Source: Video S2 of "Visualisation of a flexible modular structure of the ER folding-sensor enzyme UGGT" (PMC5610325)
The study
The authors examine the overall structure of UGGT, an enzyme that adds glucose to incompletely folded glycoproteins, using crystallography, SAXS, electron microscopy and high-speed atomic force microscopy (HS-AFM). UGGT has an N-terminal folding-sensor region (about 125 kDa) and a C-terminal catalytic domain (about 35 kDa).

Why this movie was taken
It is one of a pair in which the protein is held to the surface by one end or the other. Here purified full-length UGGT from the thermophilic fungus Thermomyces dupontii carries a His6 tag at its C-terminus, which binds Ni2+ on a mica surface; the companion movie uses an N-terminal tag. Single panel, one molecule, in buffer with 2 mM CaCl2, at room temperature. No fluorescent label: in AFM images of this kind brighter normally means taller. A red dot and a blue dot joined by a white line are overlaid; their meaning is not stated for this movie. 10 frames per second, printed clock 0 to 29.4 s. Scale bar 10 nm.

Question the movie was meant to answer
When UGGT is held by its C-terminus, how do the parts of the molecule behave over time, and does any part move relative to another?

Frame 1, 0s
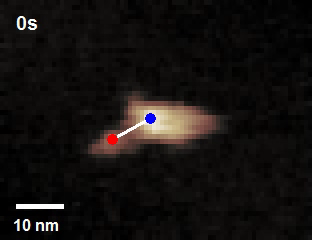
UGGT is the folding checkpoint of the endoplasmic reticulum. Its large N-terminal region (about 125 kDa) senses incompletely folded glycoproteins, and its C-terminal catalytic domain (about 35 kDa) transfers glucose from UDP-glucose to their N-glycans. In the cell, that glucose tag returns the client to the lectin chaperones calnexin and calreticulin for another folding attempt. One enzyme must serve clients of many shapes, so flexibility between sensor and catalytic domain could help it reach glycans at varying distances from a misfolded site. This experiment probes that flexibility: the C-terminal His6 tag holds the catalytic end on Ni2+-mica, leaving the rest potentially freer to move. No client or UDP-glucose is mentioned, so any motion would probably be thermal rather than catalytic.

At the start, the molecule lies as a tall, elongated body roughly 20 nm long with a lower, smaller lobe projecting obliquely from one end; tip broadening inflates these widths. The overlaid dots, about 9 nm apart, sit on the small lobe and near the body's highest part. The size difference suggests that the lobe is the catalytic domain and the body the sensor, but this frame cannot prove it. It shows an extended, two-part arrangement; whether the joint is flexible remains open.

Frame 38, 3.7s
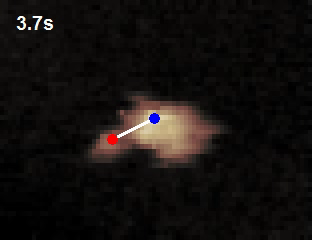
The larger body of UGGT moves relative to the smaller lobe, so the joint left open at the start now looks flexible. The body mostly stays within about 30° but jumps farther several times: its marked point covers about 50° between 1.0 and 2.8 s, and returns from each extreme within a few tenths of a second. Its reach changes as abruptly, from 13 nm at 2.5 s to about 7 nm only 0.1 s later. At 2.5 s only a low, narrow bridge joins the two parts, as expected if a flexible linker connects them.

The back-and-forth course, with no net direction, fits thermal wandering of the sensor region around a catalytic domain held by its tag. The lobe's steadiness supports that assignment, although the frames may have been aligned on it. The body also broadens at 0.6 s and looks narrower and lower at 3.1 s, probably as it rolls or tilts, or bends internally. At 3.6 s its outline is nearly cut in two, one part swung away and one still near the usual place, as if it moved while being scanned. Tip forces may contribute, so these shapes alone do not establish sensor rearrangement.

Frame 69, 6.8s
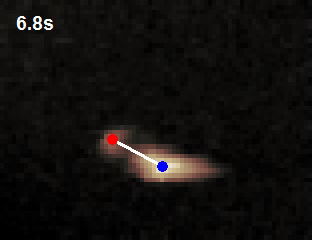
The sensor region makes its largest swing so far, carrying it clearly to the other side of the presumed catalytic lobe. Until 5.8 s the body stays mostly within a narrow arc, with one brief outlier at 4.6 s, its marked point 7.5-10 nm from the lobe. By 6.3-6.4 s it has moved out to nearly 12 nm, and over the next 0.4 s it swings about 60°, passing through intermediate positions and ending at a similar distance. Moving out may free it from contacts with the lobe or mica, but one event cannot show this. The lobe's outline also changes, so the whole enzyme may partly pivot on its tag.

The sensor also changes shape. At 4.7 and 6.3 s an arm-like part stands out beside a notch, suggesting subdomains that open and close, or a C-shaped body seen from another side. At 6.8 s the body is narrow and tapered but still tall, perhaps turned edge-on, although movement during the scan could have cut its outline short.

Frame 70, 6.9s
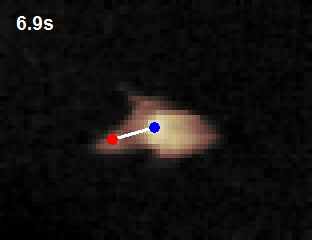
The sensor region swings back within 0.1 s, recovering about 45° of its previous 60° excursion, so the far position at 6.8 s was a brief visit rather than a new stable arrangement. Its marked point also draws in from about 12 to 9 nm from the presumed catalytic lobe, back to its usual distance. A fast, reversible excursion like this fits thermal motion about a flexible linker, with no directed stroke. The lobe's marked point stays put, as expected for the tagged end, but the lobe changes from rounded to drawn out and tapering away from the body, so it probably tilts too.

The sensor broadens from about 8 to 13 nm across, with a low projection on its lobe-facing side. It has probably rolled from edge-on to a flatter face, exposing a subdomain. Opening of the sensor is also possible. Because the swing is about as fast as one scan, the narrow outline at 6.8 s may have been partly a truncated image.

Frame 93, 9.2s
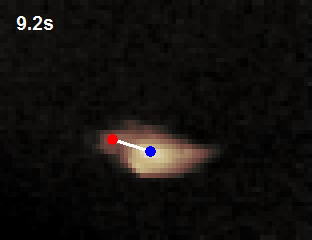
The sensor region keeps wandering around the presumed catalytic lobe and returns to the side it visited at 6.8 s, so that excursion was not a one-off. It first slips slightly past the lobe line again at 7.0-7.1 s and is back by 7.2 s; it then ranges over about 40° until 8.8 s and crosses about 60° by 9.2 s, through intermediate positions over 0.4 s. These reversals, with no regular rhythm, fit thermal motion about a flexible linker.

Reach changes just as widely. The sensor's marked point is almost 14 nm from the lobe at 7.0 s, only about 6.5 nm at 8.1 s, when the parts nearly merge, and nearly 11 nm at 7.7 s without crossing. It ends on the far side only about 8 nm away. This weakens my earlier suggestion that moving outward frees the sensor to swing; angle and reach seem only loosely coupled.

The sensor is broad at 7.3 s, shows a side arm beside a notch at 8.8 s, and is tapered at 9.2 s, much as at 6.8 s. It probably rolls as it crosses, showing a different face, though subdomain bending or motion during the scan could contribute. The lobe's outline also changes around its fixed marked point, consistent with pivoting on the tag.

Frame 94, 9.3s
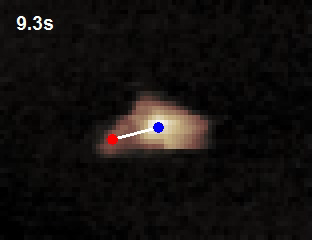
The sensor region swings back at once, recovering about 32° of its roughly 60° crossing within 0.1 s, so the far side again holds it only briefly. Its marked point also moves out from about 8 to 9.5 nm from the presumed catalytic lobe. This repeats the quick return at 6.9 s, though less completely. Two such returns suggest that the linker lets the sensor reach this side but nothing there, neither lobe nor mica, holds it for long; thermal motion remains the simplest cause.

The sensor again changes from tapered to broad and blunt, with a low corner projecting on its lobe-facing side. The recurrence supports rolling coupled to the swing, exposing a subdomain, over an unrelated bending event. However, its abrupt straight lower edge suggests it moved during the scan, so part of this shape may be truncated. The lobe now tapers away on the opposite side of its fixed mark, consistent with pivoting on the tag.

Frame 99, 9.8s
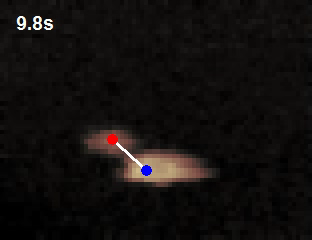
UGGT's sensor region makes another large swing around the presumed catalytic lobe. Until 9.7 s it wanders within about 15°, then its marked point swings nearly 60° by 9.8 s, ending about 9 nm from the lobe. A lull followed by an abrupt crossing fits thermal hopping on a flexible linker.

The sensor's long axis hardly turns as its position shifts, so the region does not swing like a rigid arm on one hinge; the linker probably acts as a tether that also lets the sensor pivot. A low patch at 9.5 s and a hooked arm at 9.7 s appear on the side it then enters. These may be subdomains reaching out, or the sensor caught moving during the scan. It ends narrow and lower, again consistent with rolling.

The sensor briefly shows two high areas at 9.5 s, so the mark may follow height rather than a fixed site; distance changes I reported earlier may partly reflect rolling rather than changes in linker reach.

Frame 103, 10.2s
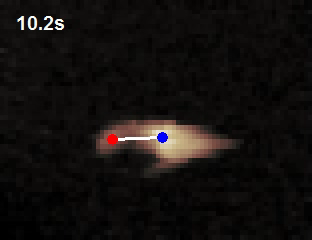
The sensor region holds its swung-out position for about 0.3 s, then swings roughly 45° back around the presumed catalytic lobe within the final 0.1 s. From 9.8 to 10.1 s its direction from the lobe varies by only a few degrees. This stay outlasts the visits at 6.8 and 9.2 s, so large swings are not always reversed at once, as I had implied. A weak contact with lobe or mica could delay the return, but so could chance in thermal motion.

The sensor changes shape during the pause: it broadens at 9.9 s, then becomes shorter and lower at 10.1 s with its marked point only 8 nm from the lobe. It probably rolls or tilts before leaving. By 10.2 s its mark is nearly 10 nm out, joined to the lobe by an arched bridge, and its long axis has again hardly turned, supporting a pivoting tether. A low arm points toward the side it left, perhaps a trailing subdomain or motion during the scan.

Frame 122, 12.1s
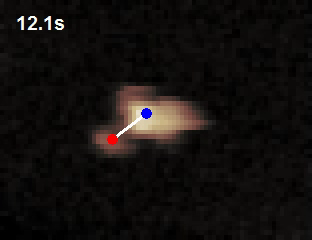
UGGT's sensor region first swings briefly back toward the side it has just left, at 10.3 s, then returns and works its way about 35° further around the presumed catalytic lobe. It advances and partly reverses several times until 11.7 s, as expected for thermal motion on a flexible linker, then settles in one direction from 11.9 to 12.1 s. Its marked point lies about 13 nm from the lobe at 10.5 s but only about 9 nm from 11.8 s onward. The sensor's tapered end keeps nearly the same direction throughout, again supporting a pivoting tether.

Two arms flank the sensor's lobe-facing end at 10.5 s; it is compact at 10.8 s, narrow at 11.5 s, and broad enough to merge with the lobe at 11.8 s. At 11.9 s a pointed arm reaches back past the lobe with an open notch beneath it. Other UGGT structures contain four thioredoxin-like domains in the sensor [PMC8024514], so these arms could be subdomains revealed by rolling or bending. The narrow form now appears well short of the far side, weakening my suggestion that rolling is coupled to large swings.

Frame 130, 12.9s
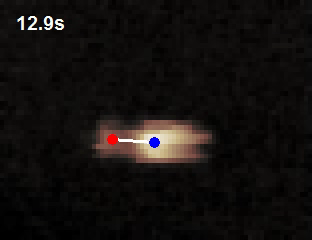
UGGT's sensor region gives up its drift around the presumed catalytic lobe in one step. After wandering between about 25° and 50° on the side it had reached, its marked point swings about 30° back between 12.8 and 12.9 s, undoing most of a shift built up over nearly 2 s. The point stays roughly 7.5-9 nm from the lobe, so this swing needs little change in reach. The long axis again hardly turns, supporting a pivoting tether moved by thermal motion. The 25° jump at 12.5 s is less certain: two high areas lay close together at 12.4 s, so the mark may have switched between them.

The sensor is drawn out at 12.2 s and rounded at 12.8 s; at 12.9 s its lobe-far end shows two prongs around a notch, with a clear waist separating it from the lobe. Rolling or bending may reveal two subdomains there, whereas earlier arms mostly stood near the lobe. The straight, flat outline suggests scan distortion, so a single view cannot establish opening of the sensor.

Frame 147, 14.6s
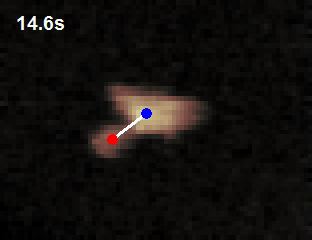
UGGT's sensor region moves in and out on its tether as well as around it, giving the widest range of reach so far. At 13.8 s it crowds against the presumed catalytic lobe, with its marked point only about 6 nm away and the two outlines nearly merged. Just 0.2 s later the mark is about 16 nm out, and bare mica seems to separate the parts. A bridge is back at 14.1 s, so the enzyme had probably not come apart; a thin linker could have been too low or mobile to detect. The gap does not depend on the mark.

The sensor itself distorts during this event. It is angular at 13.8 s, two-humped at 14.0 s, drawn out in line with the lobe at 14.1 s and stepped at 14.2 s, so its long axis turns briefly here before ending nearly where it began. It also swings about 45° from 14.0 to 14.6 s, when an arm points back beside the lobe, leaving a notch. Subdomain bending, motion during the scan, or a pull by the tip could explain these forms; UGGT deliberately disturbed by the tip in a companion movie opens into a chain of lobes.

Whether the parts separate like this in the cell is disputed: crystal structures of another fungal UGGT show the catalytic domain tightly packed on the sensor's last two domains, and their authors argue that AFM pulls them apart [PMC8024514].

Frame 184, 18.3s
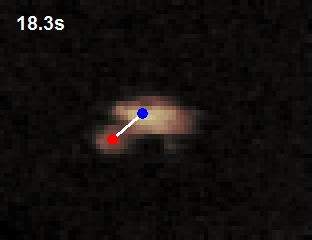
UGGT's sensor region mostly keeps to one side of the presumed catalytic lobe but makes one large, brief excursion: its marked point climbs about 60° from 16.7 to 16.9 s and falls most of the way back by 17.0 s, as expected for thermal wandering on a tether. Reach varies independently. The parts nearly separate at 15.2 s, with the mark between 11 and 12 nm out; the sensor crowds the lobe by 17.0 s, and at 17.7 s its mark is about 12.5 nm out, again with only a very low bridge or bare mica between them. They are joined again 0.1 s after each gap, so the similar gap at 14.0 s was probably also linker extension, not breakage.

The sensor also returns to an earlier form. The arm and notch of 14.6 s persist at 15.2 s, give way to a broader, taller body by 16.4 s, and reappear at 16.8 s and again at 18.3 s, when a faint projection stands on the opposite side. Such recurrence favours a real subdomain over a scan artefact. The arm shows at several different angles, so it gives little sign that rolling is coupled to position. Bending remains an alternative.

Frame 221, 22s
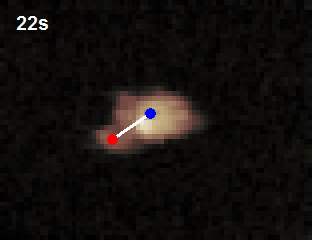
UGGT's sensor region now stays extended instead of snapping back. It first moves close on one side of the presumed catalytic lobe, reaching about 15° beyond its 18.3 s direction by 19.5 s. It then moves out, and from 20.1 to 21.0 s its mark stays 10.5-13 nm from the lobe, while earlier extensions of this size lasted only a few tenths of a second. Throughout that second its direction varies by only about 13°, less than the wandering before and after. Something, perhaps a contact with the mica, may be holding it out, though the movie does not report one. The bridge is very low, or absent, at 20.2-20.3 and 21.0 s; the parts are clearly joined again by 21.1 s and the sensor is drawn in at 21.4 s, so the linker again appears intact. A shorter extension follows at 21.8 s.

The sensor is low when fully out at 21.0 s and tall on its lobe-facing part once drawn in at 21.1-21.4 s. Thermal tilting may lift one subdomain or stack it over another; bending could do the same. That part has often been the tallest before, so this is a known posture rather than a new one.

A projection persists on the same side despite these swings, supporting a real subdomain.

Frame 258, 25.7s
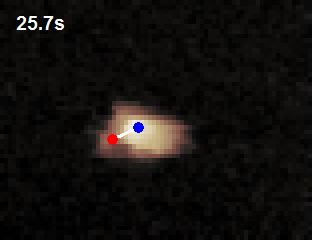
UGGT's sensor region stops wandering in and out and settles against the presumed catalytic lobe. At first it still moves freely: its mark is about 12.5 nm out at 22.4 s and under 7 nm 0.1 s later, and the bridge is very low, or absent, at 22.9 s. From 23.3 s it draws in, and from 24.1 s every view shows the mark within about 7 nm of the lobe and the outlines merged, for the remaining 1.6 s. Until now such closeness never lasted more than about 0.2 s, so chance wandering as before is an unlikely explanation; weak contacts between sensor and lobe, or new contacts with the mica, would probably be needed to hold it.

The mark's direction swings widely while the sensor approaches, up to about 65° at 24.1 s, then drops about 50° in the next 0.1 s and stays within about 25° afterward, with the outline nearly constant from 25.0 s. The long axis hardly turns. The lobe-side projection stands out as a separate arm at 23.5 s and a hooked one at 23.8 s, then becomes a blunter corner as the sensor closes in, while a prong appears briefly at the far end at 24.5 s. Rolling or subdomain bending could explain both. The lobe-facing part stands tallest in the compact form, probably through tilting.

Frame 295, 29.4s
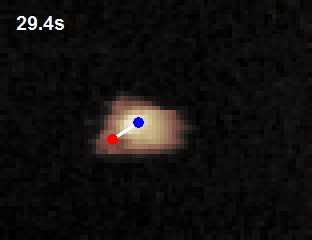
UGGT's sensor region stays against the presumed catalytic lobe to the end but switches position there, so it is held close without being locked. Its mark jumps about 45° within 0.1 s at 26.0 s, remains on that new side, overhanging the lobe, until 27.6 s, and jumps about 45° back at 27.7 s. It then drifts a little further back and ends in nearly the same compact form as at 25.7 s. The earlier large swings mostly reversed within 0.3 s; this position lasts about 1.7 s. Two longer-lived positions with quick changes between them suggest that weak contacts hold the sensor in one compact arrangement or another. Mica or tip could supply those contacts, and tip broadening could merge parts that do not touch. At such short reach a small shift gives a large angle, but the whole body also shifts, without its long axis turning much.

The sensor's lobe-facing corner recurs throughout, consistent with a real subdomain. Across the movie, the sensor swings and changes reach relative to the lobe, most simply through thermal motion on a flexible linker, until it enters a lasting compact state. Bending within the sensor remains unproven against rolling.

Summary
UGGT senses misfolded glycoproteins with its large N-terminal region and adds glucose with its C-terminal catalytic domain, returning clients to calnexin and calreticulin. The catalytic end is tagged to Ni2+-mica, so the small, low lobe is presumed to be the catalytic domain and the tall body the sensor.

For the first 24 s the sensor wanders around the lobe, changing direction by about 10° between successive frames and largely forgetting its direction within half a second. Large swings of about 60° end at 6.8 and 9.2 s and reverse partway within 0.1 s; a third, at 9.8 s, lasts about 0.3 s. Its marked point is usually 8-11 nm from the lobe, with extremes of about 6 and 16 nm within 0.2 s at 13.8-14.0 s. Near-separations at 14.0, 15.2, 17.7, 20.2, 21.0 and 22.9 s, among others, are all followed by rejoining; the longest extended stay is 20.1-21.0 s. From 24.1 s to the end the sensor remains within about 7 nm of the lobe, where it switches position at 26.0 and 27.7 s. The early movement fits thermal motion on a flexible linker; the lasting compact state suggests added contacts.

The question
The movie answers partly. Two parts of UGGT clearly move relative to each other: the sensor lies on one side of the lobe at 0 s, on the other at 9.2 s, back by 18.3 s and pressed close at 29.4 s. At 10.2 s an arched bridge joins them.

The N-terminally tagged companion shows the complement: there the large body keeps its place and outline while the small lobe swings over about 90°. This supports the domain assignment and shows that whichever end is tagged stays put. Here the lobe's mark never moves at all, so the frames may have been aligned on it, and the lobe's outline changes too. Tip forces may contribute: a third movie shows UGGT pulled into a chain of lobes when deliberately disturbed by the tip. Bending within the sensor is not separated from rolling. This movie is one molecule.

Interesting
First, the sensor's long axis hardly turns while its position shifts, except in brief distorted views such as 14.0-14.2 s. It could pivot freely on its tether, or mica contacts or the scan direction could fix its apparent orientation. I am fairly sure of the observation but unsure of the cause. Rotating the scan direction or varying the salt would test this.

Second, the sensor spends the last 5 s close to the lobe, although earlier closeness never lasted beyond about 0.2 s. Crystal structures of Chaetomium thermophilum UGGT show the catalytic domain tightly packed against the sensor's β-sandwich domains, and their authors argue that this unit is rigid and that separation under AFM is mechanical [PMC8024514]. The compact form may therefore resemble the packed enzyme and the looser forms a surface- or tip-loosened one; alternatively, looser forms may help reach distant glycans. Confidence is low, since tip broadening can merge the parts. Varying tip force, locking the interface with a disulfide, or adding UDP-glucose and a misfolded client would test it.

Third, a side arm beside a notch recurs, notably at 4.7, 14.6-15.2, 16.8 and 18.3 s. It is probably a thioredoxin-like subdomain, though whether it bends or merely comes into view is unclear. Simulated AFM images and disulfide-locked sensors could distinguish these.

